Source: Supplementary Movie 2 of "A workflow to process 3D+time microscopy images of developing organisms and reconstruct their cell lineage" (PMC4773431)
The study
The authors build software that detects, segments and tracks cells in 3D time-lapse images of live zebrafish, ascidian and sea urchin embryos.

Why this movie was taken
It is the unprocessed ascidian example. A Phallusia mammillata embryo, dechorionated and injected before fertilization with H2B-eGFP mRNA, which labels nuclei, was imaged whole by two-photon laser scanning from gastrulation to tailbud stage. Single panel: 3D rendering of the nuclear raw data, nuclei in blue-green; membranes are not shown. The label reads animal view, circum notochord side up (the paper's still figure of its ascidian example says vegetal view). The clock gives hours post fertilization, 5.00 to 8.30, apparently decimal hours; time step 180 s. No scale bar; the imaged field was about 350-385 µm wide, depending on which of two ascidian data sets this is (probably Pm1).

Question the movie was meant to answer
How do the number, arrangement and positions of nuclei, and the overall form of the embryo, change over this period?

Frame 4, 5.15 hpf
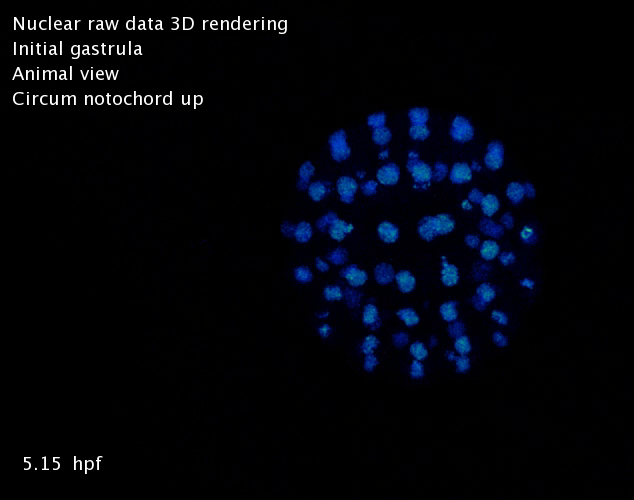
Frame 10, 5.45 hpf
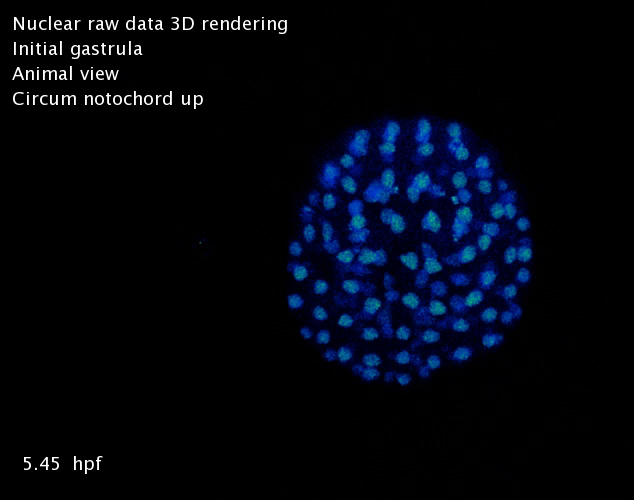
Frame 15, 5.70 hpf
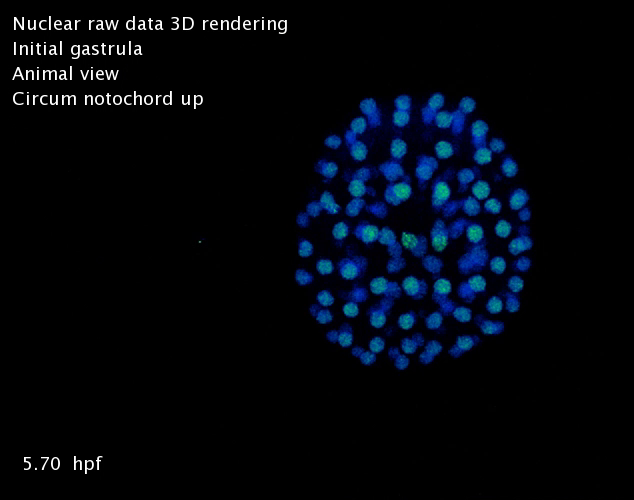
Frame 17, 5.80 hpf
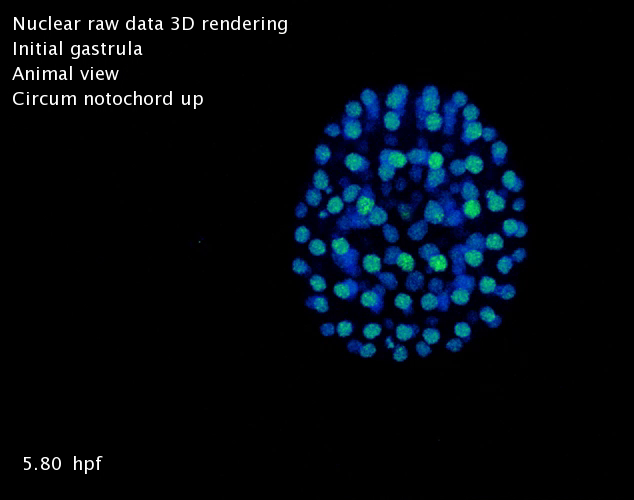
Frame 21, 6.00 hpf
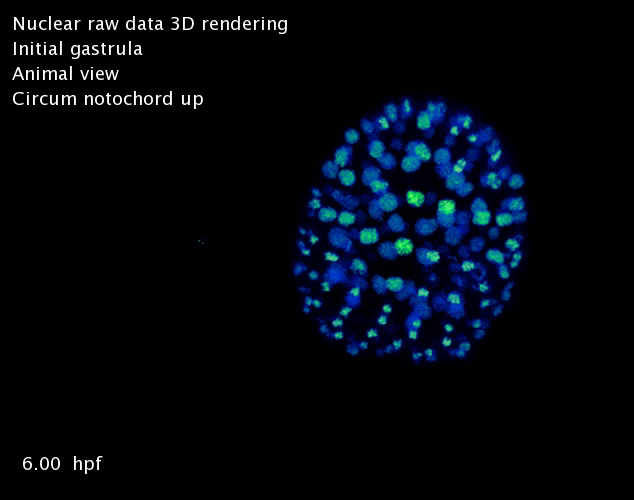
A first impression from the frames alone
The fourth wave's apparent stop at the trunk may be an accumulated delay rather than a new arrest. Seen: the lag between wave-origin and central cells grows from a few minutes in the first rounds to about 15-18 minutes in the third. In the fourth, the tail divides while the trunk surface is still in interphase. Inference: central cells last divided at about 7.05-7.10. If they took the same 70-75 minutes as the tail-end cells, they would be due at about 8.20-8.35, right where the movie ends. So the stop does not yet show trunk-specific arrest; lineages drifting apart each cycle could produce it.

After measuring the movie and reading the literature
Film ends before trunk skin is overdue
In one sea squirt embryo, trunk skin cells lag further behind tail skin cells in successive rounds of division, and the film ends before the trunk's fourth round is overdue, so it cannot show whether trunk cells have stopped dividing or are only later.

The decisive test, following trunk skin past 8.30 h, cannot be run with this movie, and single-cell tracking failed. What follows is one embryo, read from populations of nuclei.

The embryo's skin divides in waves that reach the tail end first. Scoring small bright nuclei along the axis gives a head-tail lag of about 0-3 minutes in wave one, 3-9 in wave two and 13-21 in wave three. In wave four, 79 of 87 figures in the last frame lie in the tail half, and trunk surface nuclei look interphase. The fate-map movie of apparently the same embryo agrees: visible trunk-epidermis dots rise three times, then stay flat for about 75 minutes.

The first reader is right that this does not show an arrest, but the tail cycle used was too short. Shifting the wave-three tail curve onto wave four gives 87-93 minutes at four thresholds. With 72 minutes, 184 trunk figures were due in the last four frames and 20 were seen, so the trunk would have looked overdue. With 87-90 minutes, 12-15 were due. The trunk is then not overdue.

Several things weigh against a firm reading. The fourth wave is unfinished, and cutting wave three off at its rise moved the estimate by several minutes. Onset to onset, the tail took only 78-81 minutes, which predicts 50-99 trunk figures; a moderate extra trunk delay therefore remains possible. So few figures are expected at 87-90 minutes that arrest would look nearly the same. Edge-only counts are too small to decide.

"Accumulated delay" also needs narrowing. Equal cycles would not widen the lag. Trunk cycles measured longer in both rounds: 48 against 42-45 minutes, then 54-60 against 45-48. That trunk cells add minutes each round is inferred from these curves; its cause is untested.

The paper plots cell number and cycle length for this dataset (Supplementary Fig. 3), with spread widening each round, but does not separate trunk from tail. Figs 2 and 6 give no division timing. The minute axis of Supplementary Fig. 3b appears offset: cycles of 54-56 minutes are plotted 51 minutes after imaging began.

In Ciona, a posterior-to-anterior mitotic wave in the epidermis during neurulation is known and tied to GATAb, AP-2 and cdc25 (PMC12752508; primary papers not read). This is a Phallusia case of that kind. What may remain new is a lag already growing over earlier rounds.

Next: take mother-to-daughter times from the published curated lineage for trunk and tail separately, and image beyond 9 h.

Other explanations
1. Extra trunk lengthening in this round, regulated as in Ciona (GATAb/AP-2 and cdc25): about 50%, and compatible with late-not-stopped. For: trunk cycles were already longer, and an 81-min cycle predicts more trunk figures than seen at every threshold (126 v 54, 50 v 20, 22 v 4, 13 v 0). Against: not needed at 87-90 min. No cell-cycle reporter or perturbation here.
2. Lasting arrest of trunk epidermis: about 10%; not excluded by this movie. For: sharp trunk/tail edge at frame 67 and no trunk doubling in about 75 min. Against: a similar edge in wave 3 was followed by trunk division 13-21 min later; Ciona is reported to have a wave that crosses the epidermis.
3. Detection, depth or view artefact: about 5%. For: later frames are brighter, which weakens detection of condensed nuclei. Against: seen by eye, in dot counts and at the embryo edge; tail figures are found in the same frames.
4. Different tissues compared (neural plate v epidermis): about 5%. The fate map shows trunk-epidermis dots in front; the two movies were not registered dot by dot, and Figs 2 and 6 call the view vegetal while the movie says animal.

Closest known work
Nearest, PMC12752508 (opened, a check, matched passages): states that in Ciona mitoses pass posterior to anterior across the epidermis during neurulation, patterned through GATAb, AP-2 and cdc25, citing Ogura 2011 and Ogura and Sasakura 2016. Same: tissue, direction, similar stage. Differs: Ciona. Left as possibly new: in Phallusia the lag already shows in the two previous rounds and grows. The primary papers were not found by search and not read; that the earlier Ciona division is near-synchronous is my memory, not checked.
PMC5319837 (opened): Phallusia cell-cycle asynchrony between ectoderm and endomesoderm, earlier stages.
PMC6457572 (opened): tail elongates by division and rearrangement without a growth zone; no timing.
PMC13622200 (opened): Lzts, Cdc25 and Cdk1 in Ciona neurons; other tissue.

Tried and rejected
Single-cell tracking of fate-map dots: failed, false births cluster at view jumps (main frames 26, 32, 48, 54). Purple tail-dot counts: too hidden to give doubling times. Edge-only counts: tail 93 min, trunk 4 observed against 6 expected at 81, 3 at 84 and 1 at 87 min; numbers too small to decide. Reading minutes straight from Supplementary Fig. 3b: rejected for the axis mismatch. First reader's 70-75 min tail cycle: rejected; 72 min predicts 70-273 trunk figures against 0-54 seen. Onset-based 78-81 min was not rejected and counts against the simplest reading.

